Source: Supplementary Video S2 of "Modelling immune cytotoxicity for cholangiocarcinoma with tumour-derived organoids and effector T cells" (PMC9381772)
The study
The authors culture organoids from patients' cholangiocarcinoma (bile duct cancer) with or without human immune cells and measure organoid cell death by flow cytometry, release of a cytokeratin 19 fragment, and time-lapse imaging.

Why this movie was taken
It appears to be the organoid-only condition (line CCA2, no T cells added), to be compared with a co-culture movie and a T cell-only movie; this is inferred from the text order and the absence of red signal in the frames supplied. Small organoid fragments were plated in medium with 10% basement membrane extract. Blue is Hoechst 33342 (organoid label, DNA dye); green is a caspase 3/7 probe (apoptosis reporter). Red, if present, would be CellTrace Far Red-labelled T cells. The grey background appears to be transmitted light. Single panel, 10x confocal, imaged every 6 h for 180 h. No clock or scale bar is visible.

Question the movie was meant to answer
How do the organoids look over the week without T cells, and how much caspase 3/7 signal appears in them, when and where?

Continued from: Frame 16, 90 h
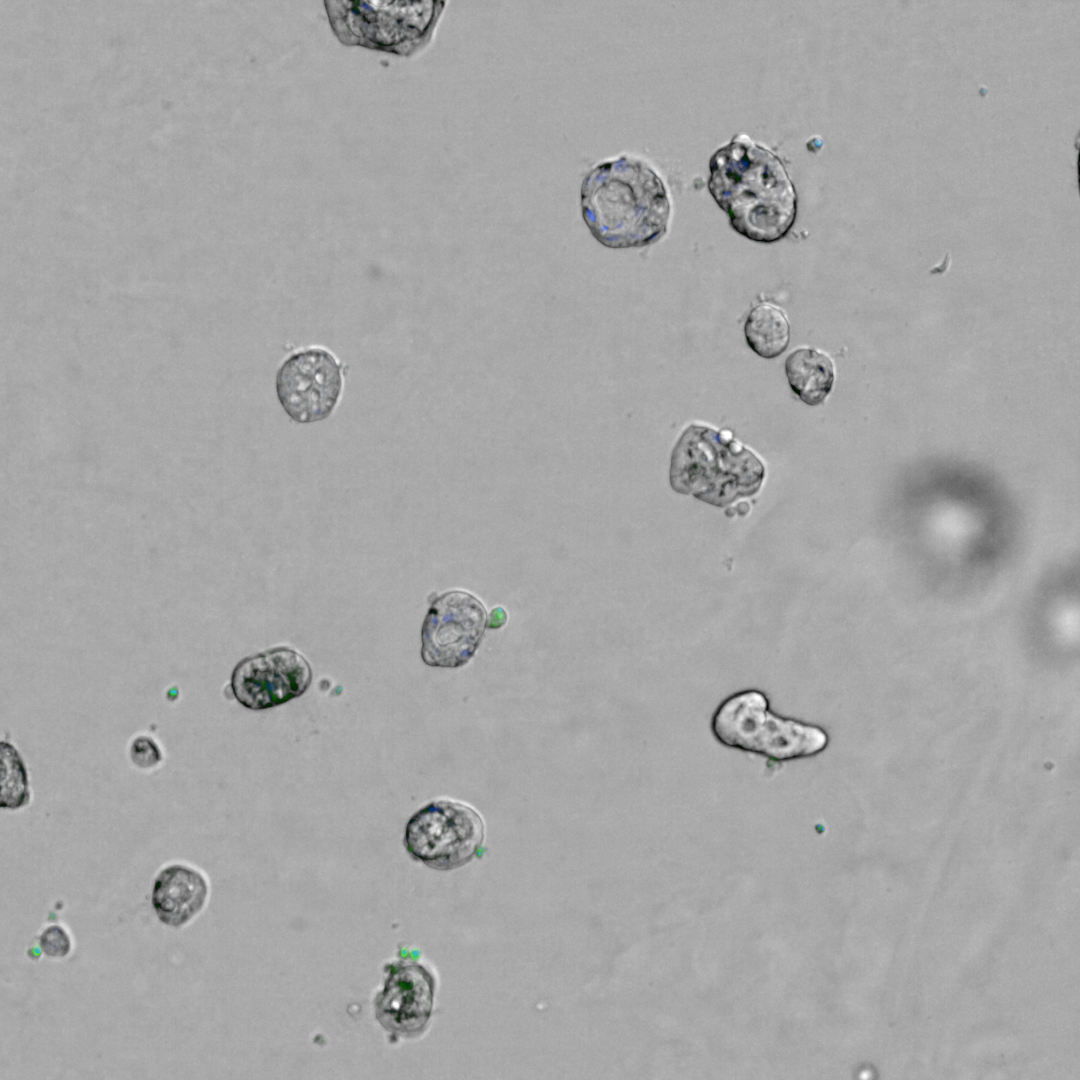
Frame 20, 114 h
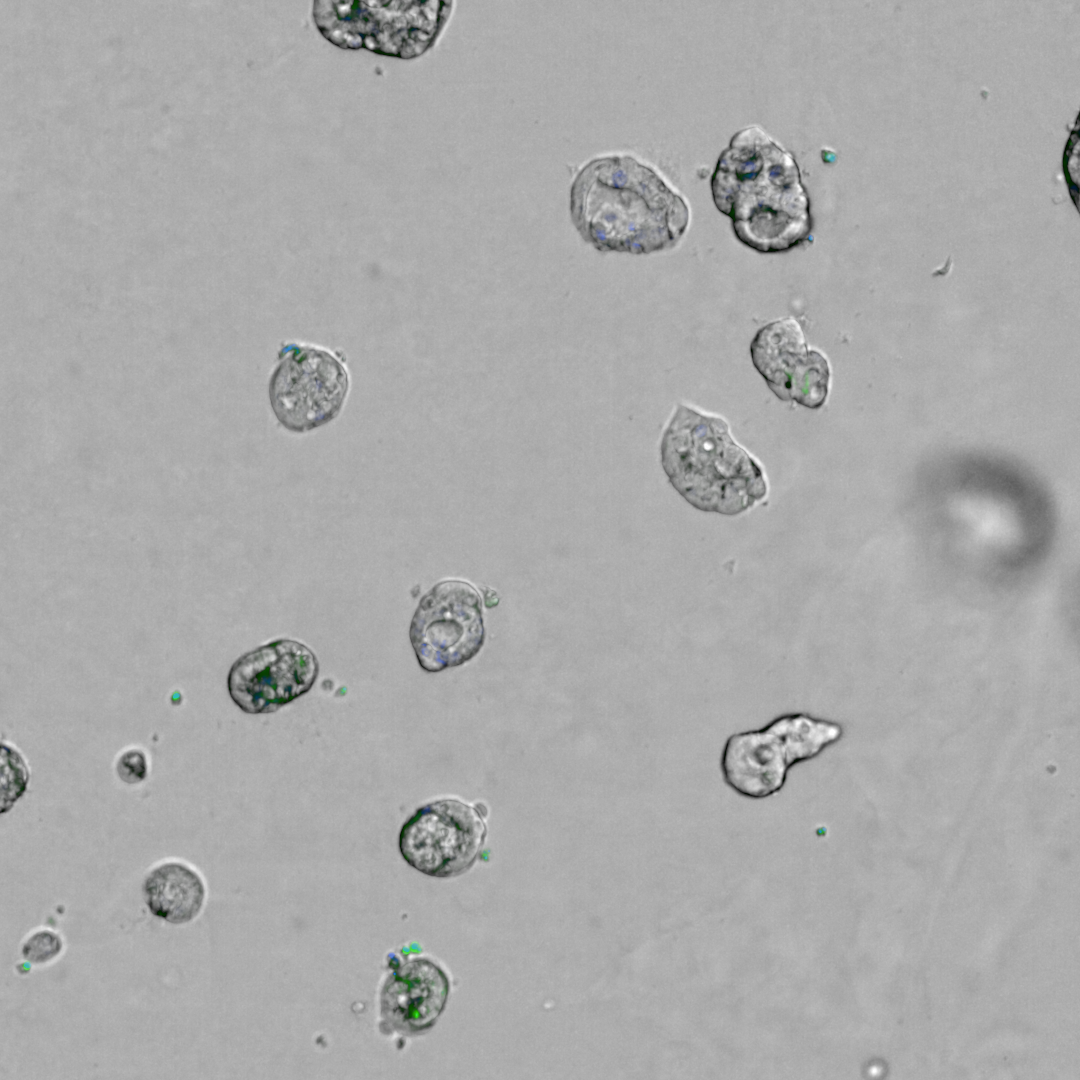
The organoid epithelia are still joining and expanding, while caspase activity now appears inside some of them. The small neighbouring pair touches by 96 h and shares a waisted outline from 102 h, probably through cell-cell adhesion. Discrete caspase 3/7 signal appears in and beside its lower lobe only at 114 h, so fusion does not prevent death within. In the lowest organoid a bright spot stands out inside by 114 h, favouring internal death, perhaps of cells shed into a lumen. The dense organoid shows mainly diffuse signal in its dark parts, which is weaker evidence. Both stay intact.

The leftmost organoid expels a dying cell in the opposite order to the earlier buds. It bulges at its upper edge at 96 h and flattens again by 102 h; a faint Hoechst and probe spot lies within that wall at 108 h, and by 114 h a bright Hoechst body with caspase signal protrudes there. Death apparently began before this cell left.

The larger organoid below the pair grows a tapered end; one edge body seems to flatten into its outline by 108 h and the other is lost from view. The central organoid's extruded body loses most of its probe signal by 102 h, while a sharp lumen shows from 102 h. The older fused pair keeps its lower cavity and a waist, perhaps because separate lumens resist rounding.

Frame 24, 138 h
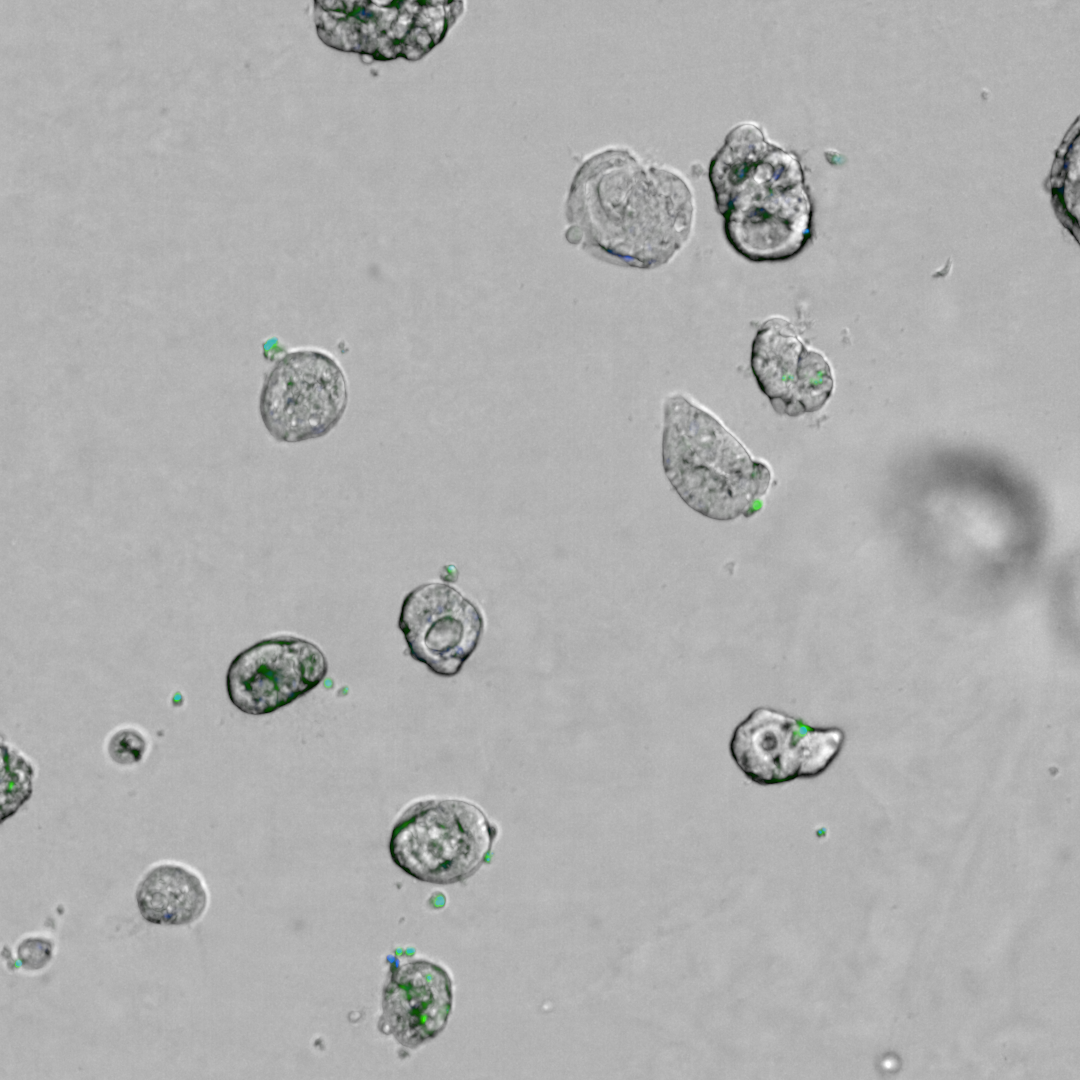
The organoid cells keep shedding bodies, and these die on very different schedules while the epithelia persist. On the leftmost organoid the expelled body becomes one of the brightest caspase 3/7 signals in the field by 120 h and stays tethered, while the organoid keeps growing. From the rounded organoid above the lowest one, a body budding at 120 h without obvious probe signal is positive by 126 h and then separates. On the tapered organoid, a body becomes positive only at 138 h after at least 12 h outside. The slowest is the second body shed by the dense organoid: unlabelled beside it since about 30 h, it gains caspase and Hoechst signal together at 126 h, so lost attachment alone did not kill it promptly.

At the refractile body's neck, caspase activity appears by 120 h and intensifies, while a round, lumen-like cavity becomes clear in its broad lobe. The newer fused pair broadens while its internal spots persist, and a discrete spot appears inside the organoid cut by the left edge at 138 h.

The large cyst loses its clear lumen by 126 h and appears broad and granular, with a notch at 138 h. Its outline does not shrink, so cells filling or folding into the cavity, or focus, fit better than fluid loss. An unlabelled round body appears beside it at 138 h.

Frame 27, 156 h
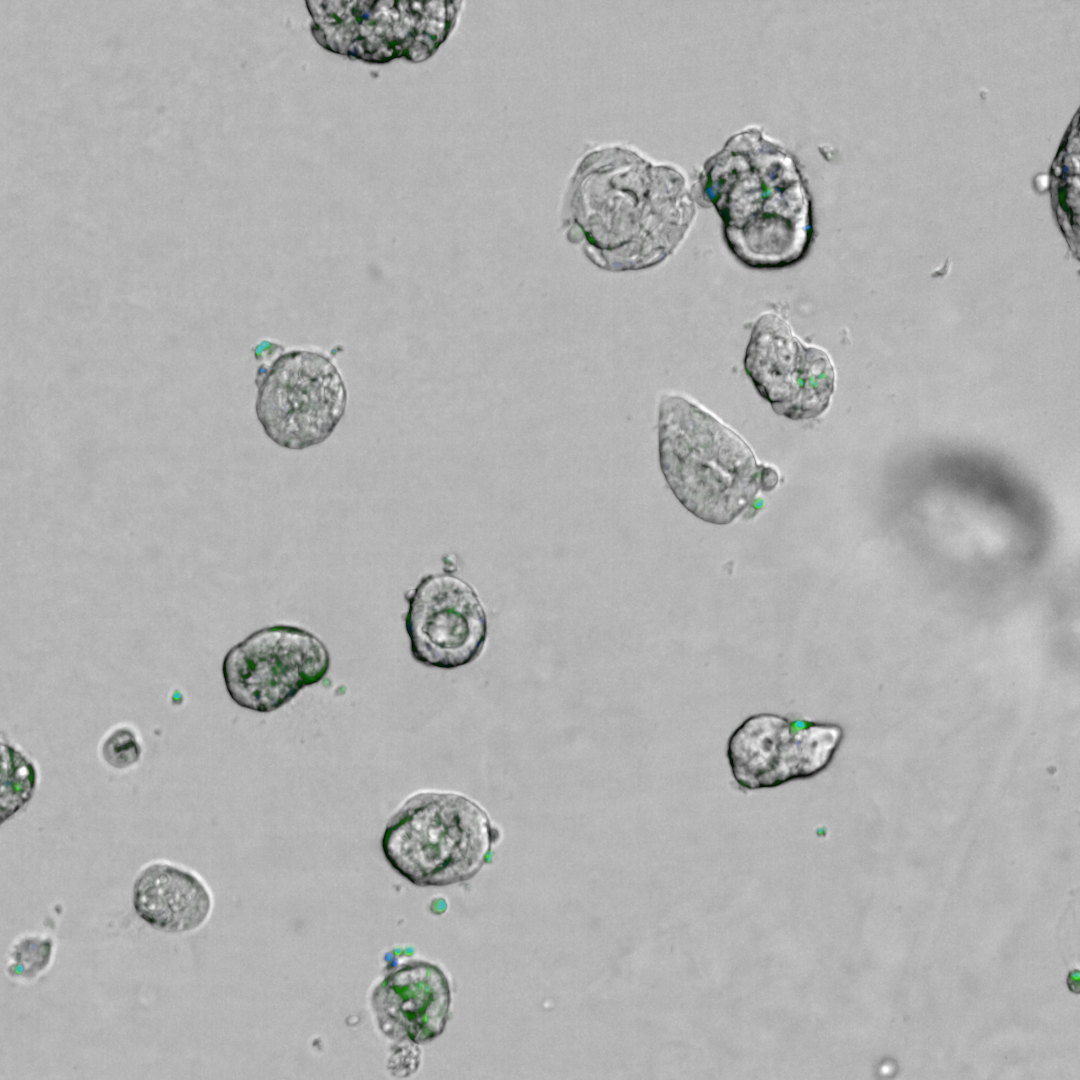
The organoid cells are still shedding and reshaping, and discrete caspase spots multiply inside a few organoids without breaking them up. On the tapered organoid, the broad side bulge pinches into a round body by 150 h, consistent with a contracting neck, yet it stays caspase 3/7-negative. Its positive neighbour gains Hoechst from 144–150 h, hours after caspase activation, perhaps because the dying cell's membrane is leaking or its chromatin condensing. The central organoid instead draws in its lower protrusion by 150–156 h and keeps its lumen, so not every bulge leads to shedding.

In the older fused pair, an internal caspase spot is clear by 144 h and persists, while the lower cavity stays open. At the edge facing the large cyst, a strongly Hoechst-positive cluster appears at 150 h with little caspase signal, probably dead or dye-permeable cells, as the wall there bulges outward and meets the cyst by 156 h. A granular, negative body emerges from the lowest organoid as its outline smooths and its internal spots persist. Together these favour local death or retained debris.

The refractile body loses its clear cavity by 150 h and its waist fills out, while its caspase-positive neck spot remains: its tissue keeps remodelling around the dying cells.

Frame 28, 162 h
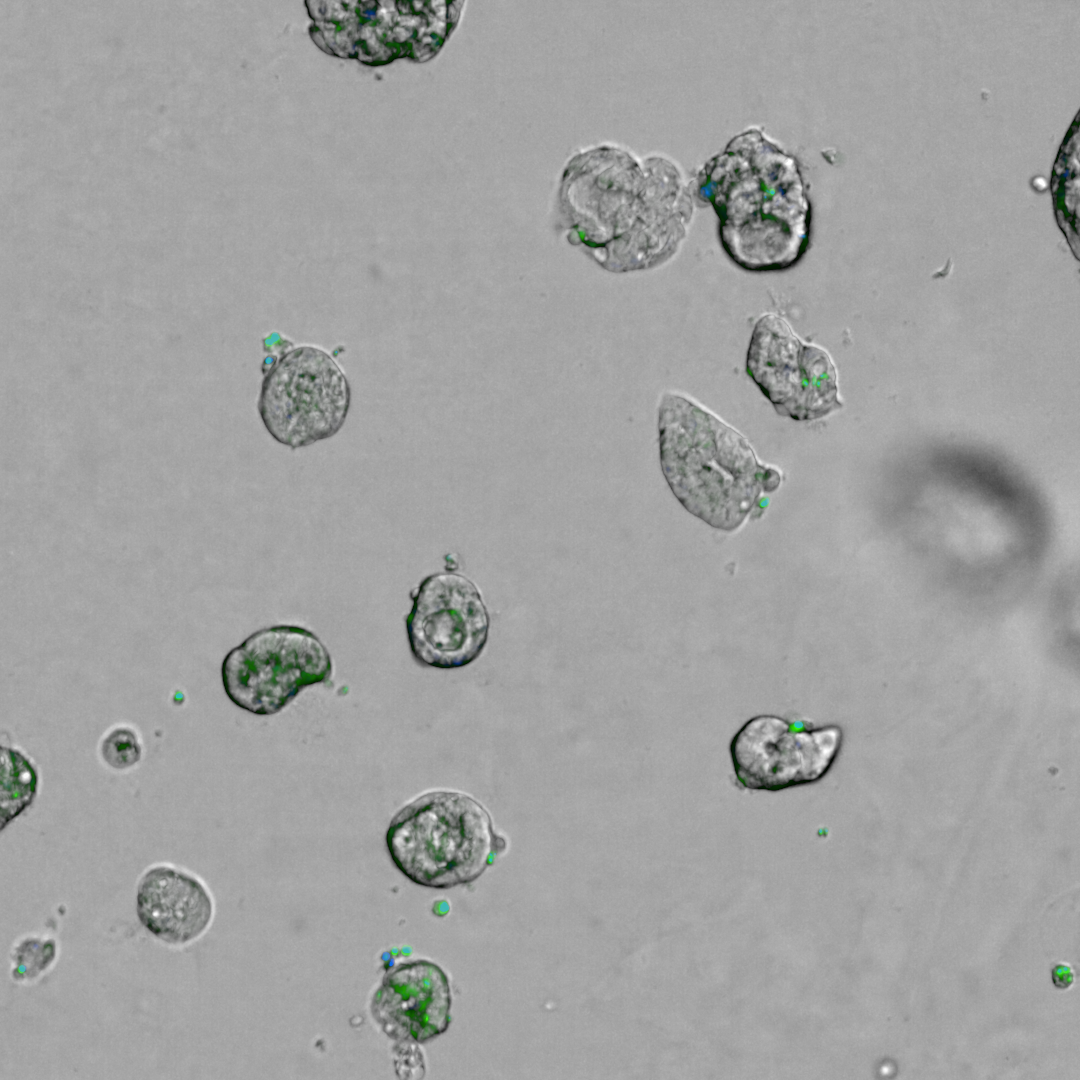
The organoid cells keep reshaping their epithelia while confined apoptosis persists. In the large cyst, the notch deepens and two lobes bulge apart around a curved cleft. Uneven cortical tension or partial collapse of the lumen could cause this; its wall shows no widespread caspase 3/7 signal, but one discrete spot brightens where the unlabelled round body outside touches it. The newer fused pair draws out a small point at one end, perhaps through local matrix pulling or contractility. The large cyst and the older fused pair remain in contact beside the Hoechst-bright cluster, without visibly merging.

The tapered organoid has not released its pinched body. The faint probe signal where the two meet was already there at 150 h and the body itself stays largely negative, so caspase activation there is only a possibility. The discrete positive spots in both fused pairs and at the refractile body's neck persist, consistent with retained dying cells or debris.

Diffuse probe signal spreads along dark organoid rims in this frame because the transmitted background darkened again, so it does not show a burst of death; only the discrete spots count as evidence of internal apoptosis.

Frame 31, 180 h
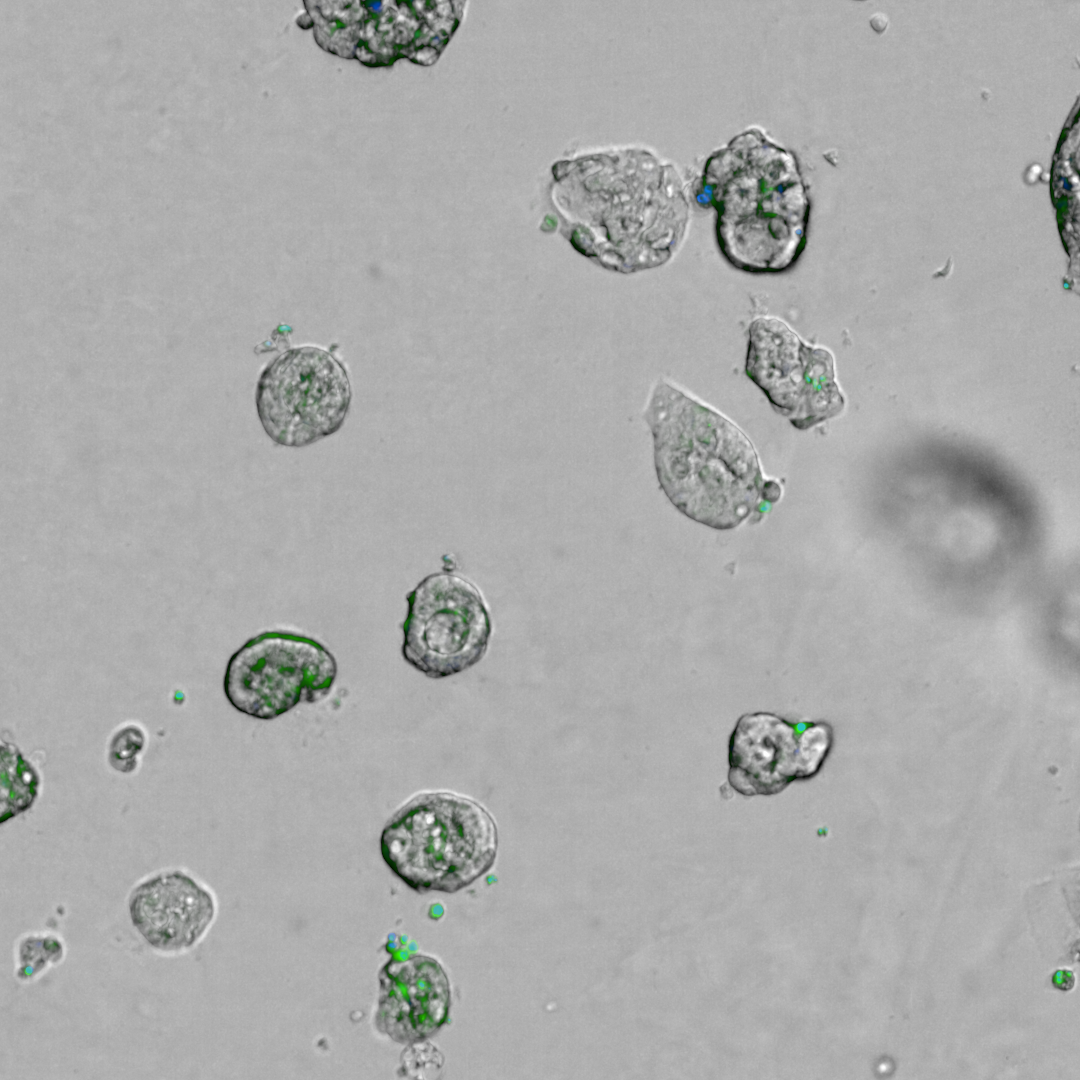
The organoids end the week largely intact and still growing, with clear caspase 3/7 activity concentrated in small bodies and a few internal spots. This is the low but real baseline against which T cell killing can be compared.

The large cyst loses its notch by 168 h, showing that its two-lobed shape was transient, probably through relaxing cortical tension or lumen refilling. A round body just outside its wall is caspase-positive at 174 h and dimmer at 180 h. A similar unlabelled body had sat there since 138 h, although it is hard to see at 168 h, so late activation in an already extruded cell fits better than expulsion of a dying one. On the lowest organoid, the positive cluster brightens from 168 h where it meets the epithelium, so death or shedding continues there. The Hoechst-bright cluster at the older fused pair's edge also persists.

The rounded organoid above the lowest one loses its side bulge by 168 h and a rounded body is visible within the wall there, while the positive remnant stays outside; the bulge was probably reabsorbed. The tapered organoid's pinched body remains attached and mostly negative after about 30 h, so pinching alone does not trigger prompt apoptosis. The refractile body's waist deepens again and its smaller lobe regains a clear cavity beside the persistent positive spot.

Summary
Bile duct cancer cells survive in dilute matrix as self-organising epithelia: they adhere, probably divide, and open lumens, presumably by pumping fluid. Tracked organoids enlarged roughly five- to ninefold in outline area (2.2 to 3 times in diameter) by 180 h, and were still gaining 10–40% in area after 138 h. Three pairs fused: two small fragments by 24 h, the upper neighbours by 48–54 h and another pair by 102 h; the last two kept lobes or internal boundaries. Lumens were unstable. The large cyst's outline shrank by about a tenth when its cavity closed at 42 and 54 h and regrew when it reopened, but its cavity was lost again by 126 h without shrinkage. The central organoid's cavity narrowed by 78–84 h but was sharp again from 102 h.

The epithelia also shed small bodies, some of which activated executioner caspases only after budding, while at least one carried signal before it left. Signal began at 6 h and rose from about 66 h, with discrete bright spots inside some organoids from 114 h. Most tracked organoids stayed intact, so local death coexisted with growth and remodelling.

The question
Largely answered for this field. No CellTrace signal appears in any frame, whereas both companion movies carry it from the first frame, so this is very probably the organoid-only condition. Most organoids enlarge and persist to 180 h. No caspase 3/7 signal is visible at 0 h; two small bodies are positive at 6 h and only a few at 54 h. Visible probe covers about 0.14% of the field at 90 h and 0.8% at 180 h, against about 10% at 90 h with organoids and T cells and 3% with T cells alone, although those totals include dying T cells and display settings may differ. Internal spots occur in the newer fused pair (114–180 h), the lowest organoid (114–180 h), the left-edge organoid (138–180 h) and the older fused pair (144–180 h); the refractile body's neck is positive from 120 h. The amount is uncertain: background darkening at 90 and 162 h makes weak signal look like sudden rises, and diffuse signal shows mainly in dark rims.

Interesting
First, detachment and caspase activation are loosely coupled. The central organoid's bud turned positive between 78 and 84 h, but a body shed by the dense organoid stayed negative for about 90 h before activating at 126 h, and the tapered organoid's pinched body stayed largely negative for about 30 h. Conversely, the leftmost organoid showed signal inside its wall at 108 h and expelled a bright caspase-positive body by 120 h. Live-cell extrusion followed by anoikis is known in epithelia, and extruded tumour cells can survive longer (PMC4337653), so both routes may operate. Moderate confidence; test with minute-scale imaging, a membrane reporter and caspase inhibition.

Second, the large cyst's early cavity loss came with outline shrinkage and no widespread caspase signal, suggesting leak and resealing, like the size oscillations reported in pancreatic and cholangiocarcinoma organoids (PMC7903752). Its later loss without shrinkage suggests filling or folding of the wall. Moderate confidence for the first, low for the second; test with z-stacks, a dextran tracer, and CFTR or myosin inhibitors.

Third, positive spots persist inside two intact organoids for 66 h, and some isolated remnants stay positive for about 120 h. They could be trapped debris, successive deaths or engulfed corpses. Confident about persistence, unsure of cause; test with three-dimensional imaging, a viability dye and lumen markers. Probe-positive area is therefore partly cumulative, so in the T cell assay retained debris could be mistaken for ongoing killing.

